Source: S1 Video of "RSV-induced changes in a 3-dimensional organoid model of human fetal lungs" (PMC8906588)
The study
The authors grow human lung organoids from human pluripotent stem cells (embryonic or induced) in Matrigel for 50 or 100 days, as a model of fetal lung with epithelial and mesenchymal compartments. They microinject respiratory syncytial virus (RSV) or sterile medium into the lumen and examine infection, cell types and proteins.

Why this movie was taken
To document the live behaviour of organoids still embedded in Matrigel after 100 days in culture. It is a single panel of unlabelled, greyscale transmitted-light images with black bars at both sides; no fluorescent marker is shown. Not stated: which stem cell line was used, whether this organoid was infected, the frame interval, the total time and the scale. No clock, scale bar or label is visible in the frames supplied. The framing differs between the first and last frames; the paper does not say whether the stage was moved.

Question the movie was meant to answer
What do the cells of a living 100-day organoid do over the recording, if anything, and where in the field?

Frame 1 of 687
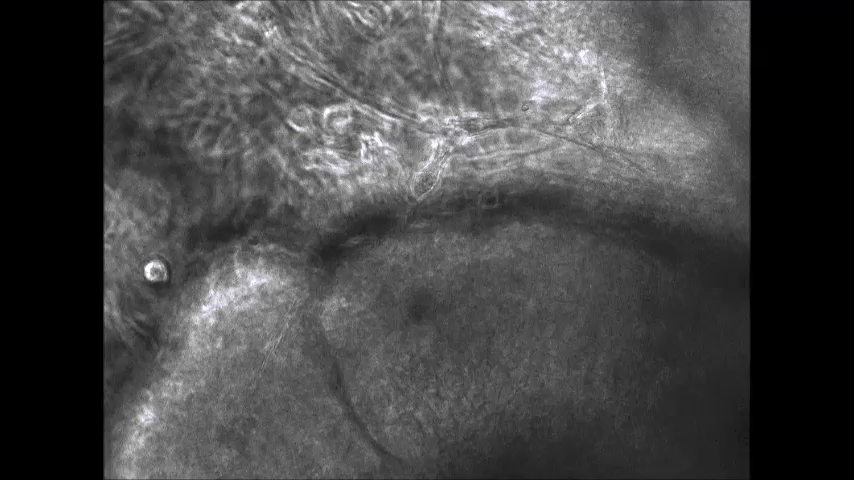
This 100-day human lung organoid combines epithelium, which folds around fluid-filled lumens, with mesenchyme that lays down matrix and signals back to it. In fetal lung, that exchange drives budding and branching, airway smooth muscle contracts spontaneously, and maturing multiciliated cells beat their cilia. A live recording can therefore test whether this tissue contains working cells: cilia would give fast, local flicker, muscle would give rhythmic tugging shared by neighbouring tissue, and migrating cells would slowly change shape and place.

The organoid has grown into at least two large, smoothly domed lobes that meet at a narrow cleft, probably epithelial buds or cysts, although without markers their lining and lumens cannot be confirmed. They are thick enough to block much of the light, and a dark band follows their curved border. Beyond it, elongated cells or cell bundles run through the Matrigel and join in a branching strand, as mesenchymal cells such as fibroblasts or muscle precursors would; a tapered process reaches from this strand toward the larger lobe. Ring-shaped profiles nearby could be rounded cells or small vesicles, and the isolated refractile sphere beside the smaller lobe could be a detached or dying cell. One frame cannot show movement, and infection status is unknown.

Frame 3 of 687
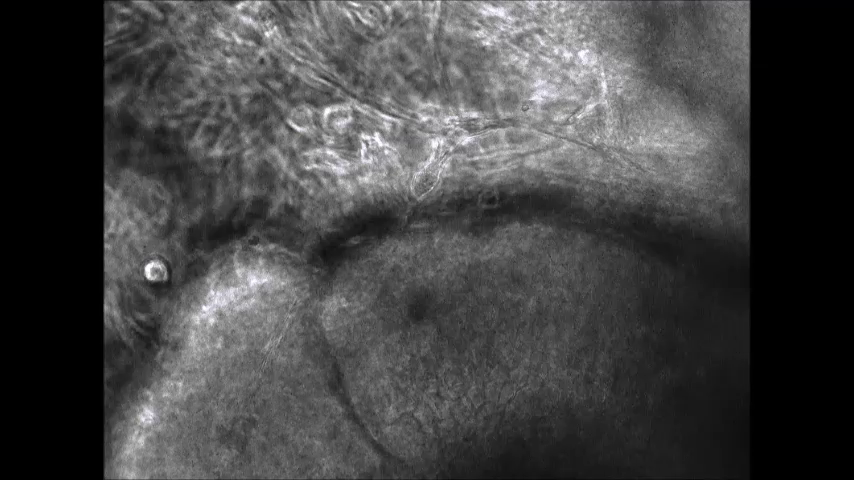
The organoid holds still over these two frame steps: neither lobe bulges or pulls back, the cleft between them stays the same width, and the mesenchymal-looking strand and the refractile sphere keep their places. No coordinated muscle-like tug is therefore under way, but so short a sample cannot exclude slow or intermittent contractions, and two frames cannot reveal a ciliary beat.

The larger lobe's shaded side looks darker and its surface texture crisper, which is better explained by a change in image quality than by tissue thickening. The clearer view does add anatomy: fine, branching lines form a mesh across the lower part of this lobe, possibly cell borders or small surface folds. The tapered process can also be followed across the dark border to the lobe's edge, so this probable mesenchymal cell may touch the lobe, although overlap at different depths would look the same.

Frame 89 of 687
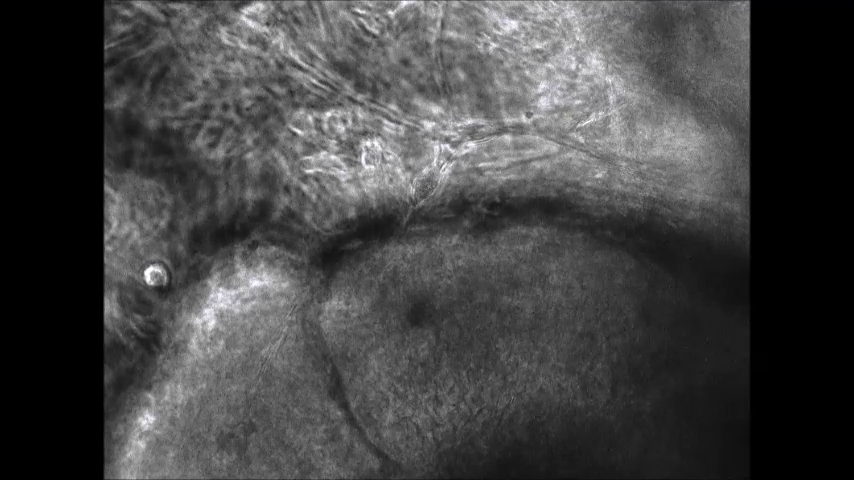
The organoid makes two movements here, the second far stronger. Between about frames 17 and 45 the small vesicle above the strand edges away from the larger lobe and returns, while the strand's junction slides slightly away from the smaller lobe and back. The lobes stay still, so this weak tug is local.

From about frame 79 the whole tissue then shifts within ten frames, very unevenly. The dim tissue beyond the strand moves most, by over half the isolated sphere's width, obliquely toward the larger lobe and away from the smaller one. The vesicle and strand move less, the lobe's dark spot and the sphere less again and about equally, and the smaller lobe and the granular cell's tapered tip least.

A smooth-muscle-like contraction beyond the strand would produce this gradient, pulling nearby tissue hardest and dragging the sphere along through the gel. Refocusing or a disturbance of the gel could contribute, since the ring-shaped profiles blur and the vesicle darkens, so these losses do not show cells disappearing. Return to the starting position, repeated with the same pattern, would favour contraction. No cell clearly migrates or divides.

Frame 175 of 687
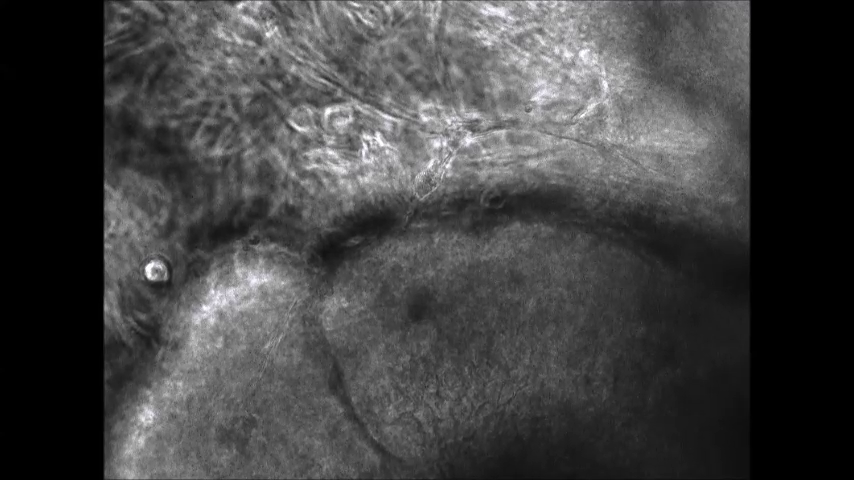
The organoid relaxes after the strong pull, then its mesenchymal-looking tissue begins a smaller one. The larger lobe's dark spot, the vesicle and the isolated sphere return by about frame 135, so the recovery takes several times longer than the ten-frame onset. The ring-shaped profiles also sharpen, so they had only left focus.

A fast shift and slow, complete return is what smooth-muscle-like shortening followed by elastic recoil would produce. The reversal argues against a lasting refocus, although a gel disturbance that settled would also fit.

From about frame 157 the strand's junction slides away from the smaller lobe and toward the larger one, by roughly a tenth of the sphere's width, and is still held there at frame 175. The granular cell tilts with it over a tapered tip that stays in place, and the dim tissue beyond the strand edges away from the larger lobe. The lobe's dark spot and the sphere hardly move, so neither the stage nor the gel as a whole has shifted. This second pull is smaller, more local and differently directed, which suggests that other contractile cells take part.

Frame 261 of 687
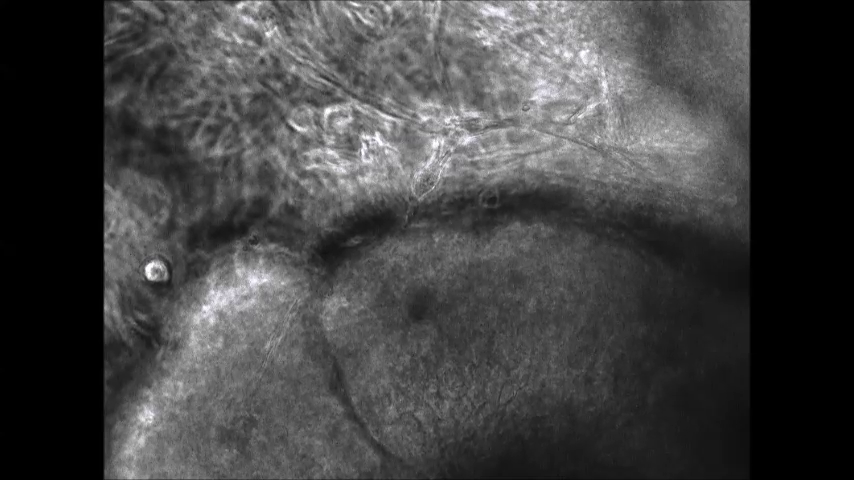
The mesenchymal-looking tissue outside the larger lobe completes one small pull and makes another, while the lobes rest. The pull under way at frame 175 releases by about frame 205. A second begins near frame 213, is held from about 225 to 235 and is released by about 255.

Both follow the same path: the strand's junction slides away from the smaller lobe and toward the larger one, the granular cell tilts over its nearly fixed tapered tip, and the dim tissue beyond the strand edges the opposite way, away from the larger lobe. The dark spot and the isolated sphere move far less. The interval ends relaxed, so the strand lying nearer the smaller lobe at frame 261 than at 175, and the more upright granular cell, show released rather than renewed tension.

A stage shift would have carried everything along, and random disturbance would be unlikely to retrace the same local pattern. Repeated shortening of smooth-muscle-like or myofibroblast cells fits better. Human lung organoids grown for about two months contain both cell types [PMC4370217], but none can be identified here. No cell visibly divides or migrates away.

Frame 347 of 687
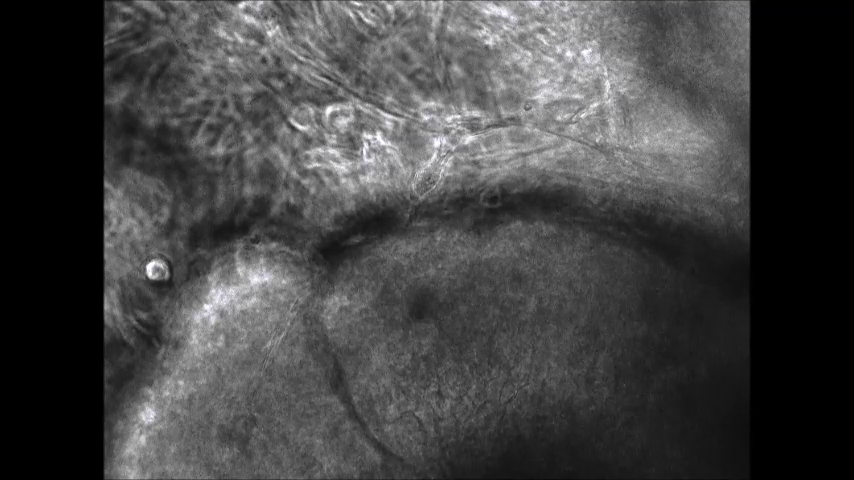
The organoid repeats its strong pull. From about frame 277 the whole tissue shifts within ten frames in almost the same pattern as at frame 79: the dim tissue beyond the strand moves most, then the vesicle and strand, then the larger lobe's dark spot and the isolated sphere about equally, with the smaller lobe and the tapered tip moving least. The ring-shaped profile and vesicle lose focus and recover. The lobe and sphere return by about frame 319, while the strand and dim tissue recoil more slowly.

The close match argues for a source inside the tissue, such as a smooth-muscle-like band that shortens and is then re-extended by elastic matrix. The two smaller pulls in between had a different pattern, so at least two contractile regions, or two strengths of recruitment, are likely. Fetal airway muscle is known to contract spontaneously and rhythmically [PMC7176812].

Five pulls now begin 56–78 frames apart, which suggests a loose rhythm. A recurrent disturbance of gel or focus is less likely but not excluded. A small offset shared even by the sphere remains, probably drift. There is no visible migration or division.

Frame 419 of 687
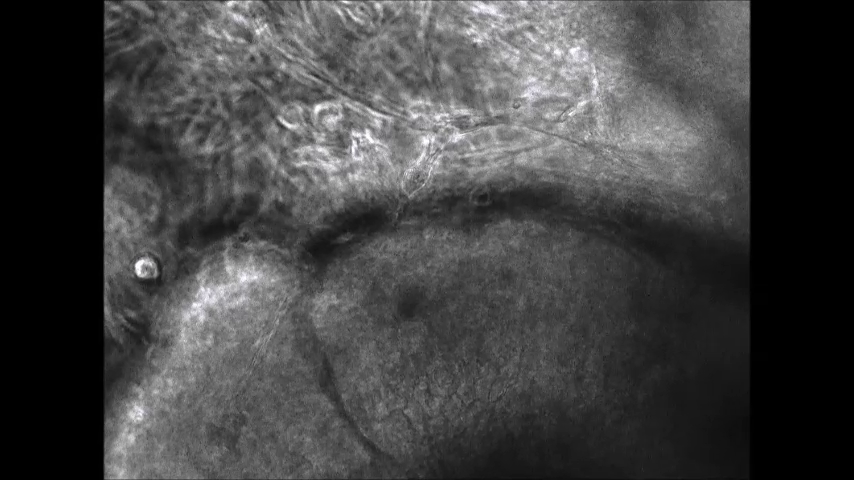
The mesenchymal-looking tissue pulls again after its longest pause so far. The slow recoil from the strong contraction finishes by about frame 361. From about frame 377 the strand's junction slides away from the smaller lobe and toward the larger one, the vesicle follows toward the lobe, and the granular cell tilts over its fixed tapered tip. The pull is held from about 391 to 399 and largely released by about 415, on the same path as the two smaller pulls before it, while the lobe's dark spot and the cleft take no part.

The gap of about 100 frames since the last onset is longer than the earlier ones. Slow relaxation of smooth-muscle-like cells after the strong contraction could delay the next, although a single gap cannot show this.

From about frame 395 a separate movement carries the dark spot, granular cell, tip, vesicle and isolated sphere equally, by nearly half the sphere's width at frame 419. Contracting tissue would leave anchored points behind, so the specimen or the view moved as a whole. Lobe shape persists, with no visible migration or division.

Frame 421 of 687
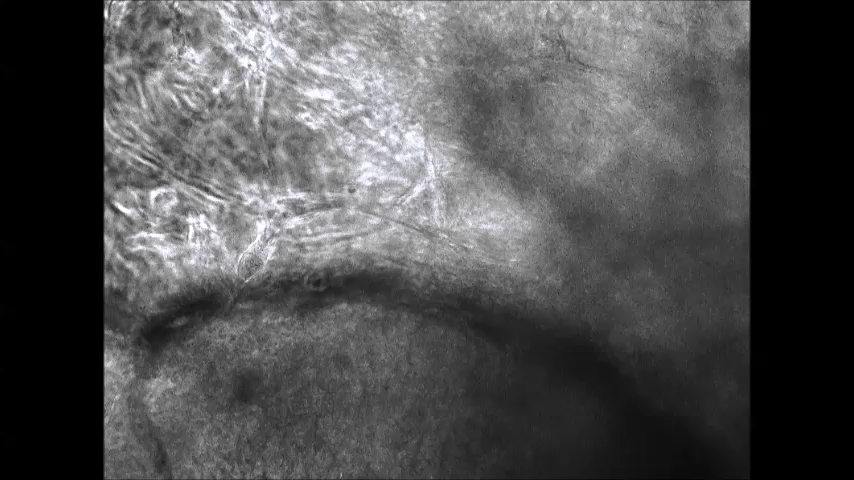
The organoid itself does nothing visible here; the view is moved to a neighbouring part of it. Between frames 419 and 420 the larger lobe's dark spot, the granular cell with its tapered tip, the strand junction and the small vesicle all jump by the same large distance, keeping their spacing and sharpness. Contracting cells would have stretched some links and slackened others, so this is a stage move. The smaller displacement before frame 419, already judged whole-field, may have been its start.

The new view shows that the fibrous, probably mesenchymal tissue narrows into a wedge between the larger lobe and a broad, light-blocking mass on its far side, which could be another lobe or thicker stroma. Thin processes fan into this wedge, where cells pulling on matrix could mechanically link the two. The isolated sphere and most of the smaller lobe are now out of view, so later motion must be judged against other structures.

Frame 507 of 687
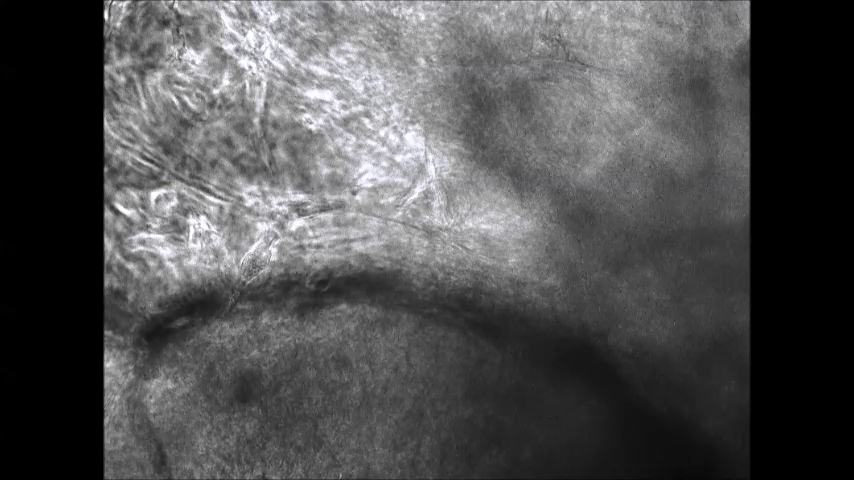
The mesenchymal-looking tissue above the larger lobe makes a weak tug and then a full pull. Between about frames 437 and 467 the small vesicle edges away from the lobe and returns, while the strand's junction slides slightly toward the wedge, much as in the weak tug near the start of the recording.

From about frame 493 the junction slides toward the wedge and the lobe by about a tenth of the isolated sphere's width, reaching nearly its full shift by about 505. The vesicle moves toward the lobe and the granular cell tilts over its fixed tapered tip. The far mass edges away from the lobe, and the lobe's dark spot stays put, so a stage shift does not explain this. Fine lines beneath the strand lose contrast, consistent with some movement in depth.

The strand is drawn toward the wedge while the far mass draws back from the lobe, so the shortening cells probably lie beyond the wedge, in or behind that mass. This local pattern matches the earlier small pulls. The last three onsets come about 100, 60 and 55 frames after the one before, an irregular rhythm. The pull is still held at frame 507. No cell visibly divides or migrates.

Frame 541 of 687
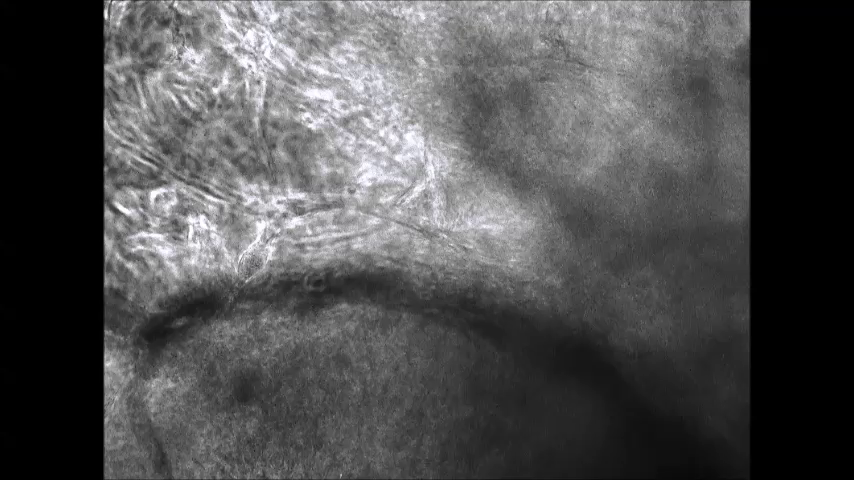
The mesenchymal-looking tissue above the larger lobe holds its pull and then lets go. The strand's junction stays drawn toward the wedge until about frame 515, then slides back, mostly between frames 516 and 530. The small vesicle and the upper granular cell return with it, while the cell's tapered tip stays at the lobe's edge and the far mass edges back toward the lobe. The fine lines beneath the strand regain contrast and the vesicle opens into a clearer ring, so these structures also return in depth.

Rise, plateau and gradual release now follow the same course as in the earlier small pulls, as expected if smooth-muscle-like cells shorten, hold and then release tension into elastic matrix. The larger lobe's dark spot hardly moves, so the pull stays within the strand, the wedge and the far mass. Fine fibres over the far mass look fainter by the end, so a slight focus change may contribute, and the contracting cells remain unidentified. Contacts persist, with no visible division or migration.

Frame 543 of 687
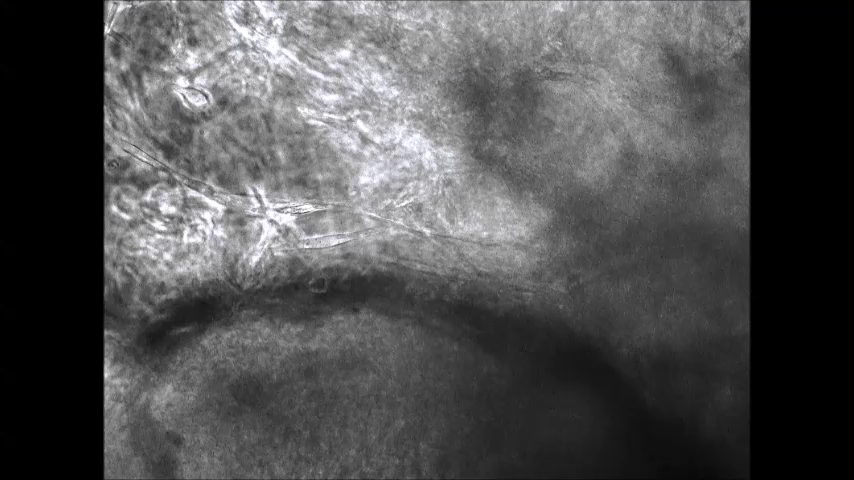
The organoid itself does nothing visible here. The focus moves to another depth and reveals a different layer of its mesenchymal-looking tissue. The granular cell blurs into a streak above the lobe's edge, while slender cells sharpen along the strand and a teardrop-shaped cell or vesicle appears above it. The lobe's border, its dark spot and the ring-shaped profile remain recognisable and shift only a little, while the wedge and far mass stay put, so cells have not moved in or out within two frames. In the strong pulls the tissue beyond the strand moved most, so this small refocusing shift does not resemble them.

The newly sharp cells are spindle-shaped and run roughly parallel to the lobe's surface, tapering into the wedge. The fine lines beneath the strand now look like the margins of one such cell. This shape and alignment suit fibroblasts or smooth-muscle precursors, which could transmit tension along the lobe, though without markers they cannot be told apart.

The branching strand I described as one connected structure is at least partly cells overlapping at different depths, so its apparent junctions are weaker evidence for mechanical coupling.

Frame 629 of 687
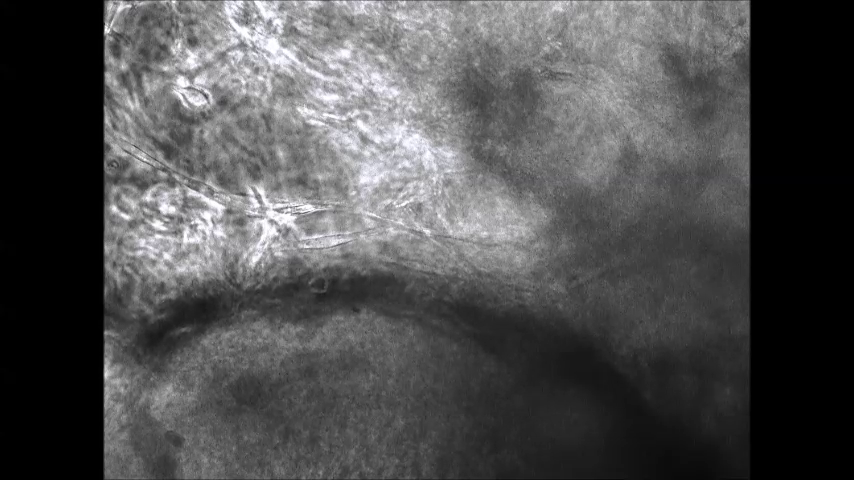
The mesenchymal-looking tissue makes another full pull and releases it. From about frame 563 the strand slides toward the wedge, is held there from about 573 to 587 and returns by about 600; the tissue then rests to frame 629. The onset comes about 70 frames after the previous one. The lobe's dark spot stays still and the far mass edges away from the lobe, as in earlier small pulls, so neither the stage nor a new focus setting explains it.

This focal plane shows how the spindle-shaped cells take part. The cell between the strand and the larger lobe is drawn toward the wedge, its bright body looks shorter, and both are restored as tension falls. The ring-shaped profile at the lobe border shifts the same way and loses contrast until the release, so there is movement in depth too. The apparent shortening could be active contraction of this cell or tilting out of focus.

The cell's thin tail away from the wedge and its process toward the wedge lie where they began by frame 629, and the teardrop-shaped cell or vesicle hardly moves. The cells are therefore displaced elastically, with no evidence that they extend, retract or migrate.

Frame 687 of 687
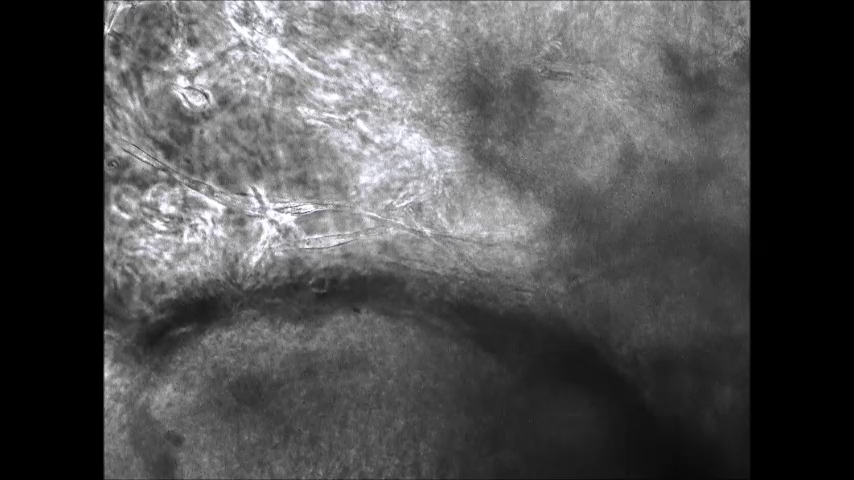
The mesenchymal-looking tissue pulls once more, about 76 frames after the last onset. From about frame 639 the strand moves toward the wedge, is held from about 651 to 663 and is largely released by 675. The spindle-shaped cell repeats its response almost exactly: it is drawn toward the wedge, its bright body looks shorter, and it recovers its outline, with its thin tail visible throughout. The ring-shaped profile again loses contrast during the pull and partly regains it. The larger lobe's dark spot and the teardrop-shaped structure hardly move.

The same cells retrace the same path at each small pull, and relax to nearly the same place. This reproducibility is hard to explain by chance disturbance of the gel, and favours smooth-muscle-like cells that shorten repeatedly in or beyond the wedge, with the strand and spindle cells loading and recoiling elastically. Whether the spindle cells generate force or only transmit it is unresolved.

The recording ends with the tissue almost relaxed. Its best-supported activity is recurrent contraction at roughly 55–100-frame spacing, strong on two occasions; no cell visibly divides or migrates away.

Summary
This organoid appears to combine domed, probably epithelial lobes with mesenchymal-looking cells that pull on their surroundings; without markers, neither identity is confirmed. The tissue makes ten brief, reversible movements, beginning near frames 17, 79, 157, 213, 277, 377, 437, 493, 563 and 639. Those at 79 and 277 are strong: the whole tissue shifts within ten frames, most in the dim tissue beyond the strand and least at the smaller lobe and the granular cell's tip, with the isolated sphere and the larger lobe's dark spot moving about equally. They recover over about 45–85 frames. Six are smaller and local: the strand slides toward the wedge by about a tenth of the sphere's width while the lobe's dark spot stays almost still and the far mass edges away from the lobe. Those at 17 and 437 are weak. The whole-field drift before 419, the view move by 421 and the refocus by 543 are not tissue behaviour. Lobe architecture persists throughout.

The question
The movie answers this largely. The cells keep their arrangement, and the mesenchymal-looking tissue above the larger lobe pulls and relaxes again and again. Each of the two classes of full pull has its own pattern, which recurs closely, and quiet intervals show none. Contraction is therefore the best explanation, although no contracting cell is identified and each pull includes some movement in depth. I saw no clear migration, division or lasting change of cell shape. Nothing in the lobes flickers locally as cilia would, but the compressed recording could hide fine beating. Infection status, real rates and scale remain unknown.

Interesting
First, onsets lie about 54–100 frames apart (mean about 69), with variable strength. This could be a loose pacemaker recruiting different muscle patches; fetal airway muscle contracts rhythmically under a proximal pacemaker [PMC7176812], and lung organoids contain smooth muscle and myofibroblasts [PMC4370217]. Confidence is high for recurrence and moderate for rhythm. Timed calcium imaging with beads in the gel and fixed focus, with and without nifedipine or blebbistatin, would test it.

Second, the granular cell tilts in the small pulls while its tapered tip stays fixed at the lobe's edge, as if anchored there; in the strong pulls the tip moves less than the strand. This could transmit mesenchymal force to epithelium. Confidence is high for the fixed tip in small pulls and low for true contact. Confocal imaging of vinculin, E-cadherin and laminin, then laser-cutting the process, would test it.

Third, spindle-shaped cells run along the lobe into the wedge, and one is drawn toward the wedge with a shorter-looking body in both pulls seen at that depth (frames 563–599 and 639–675). It could be contractile muscle or a passive fibroblast, possibly tilting in depth. Confidence is high for the movement and low for identity. Staining for smooth-muscle actin, desmin and PDGFRα, with fast z-stacks of single cells during a pull, would test it.

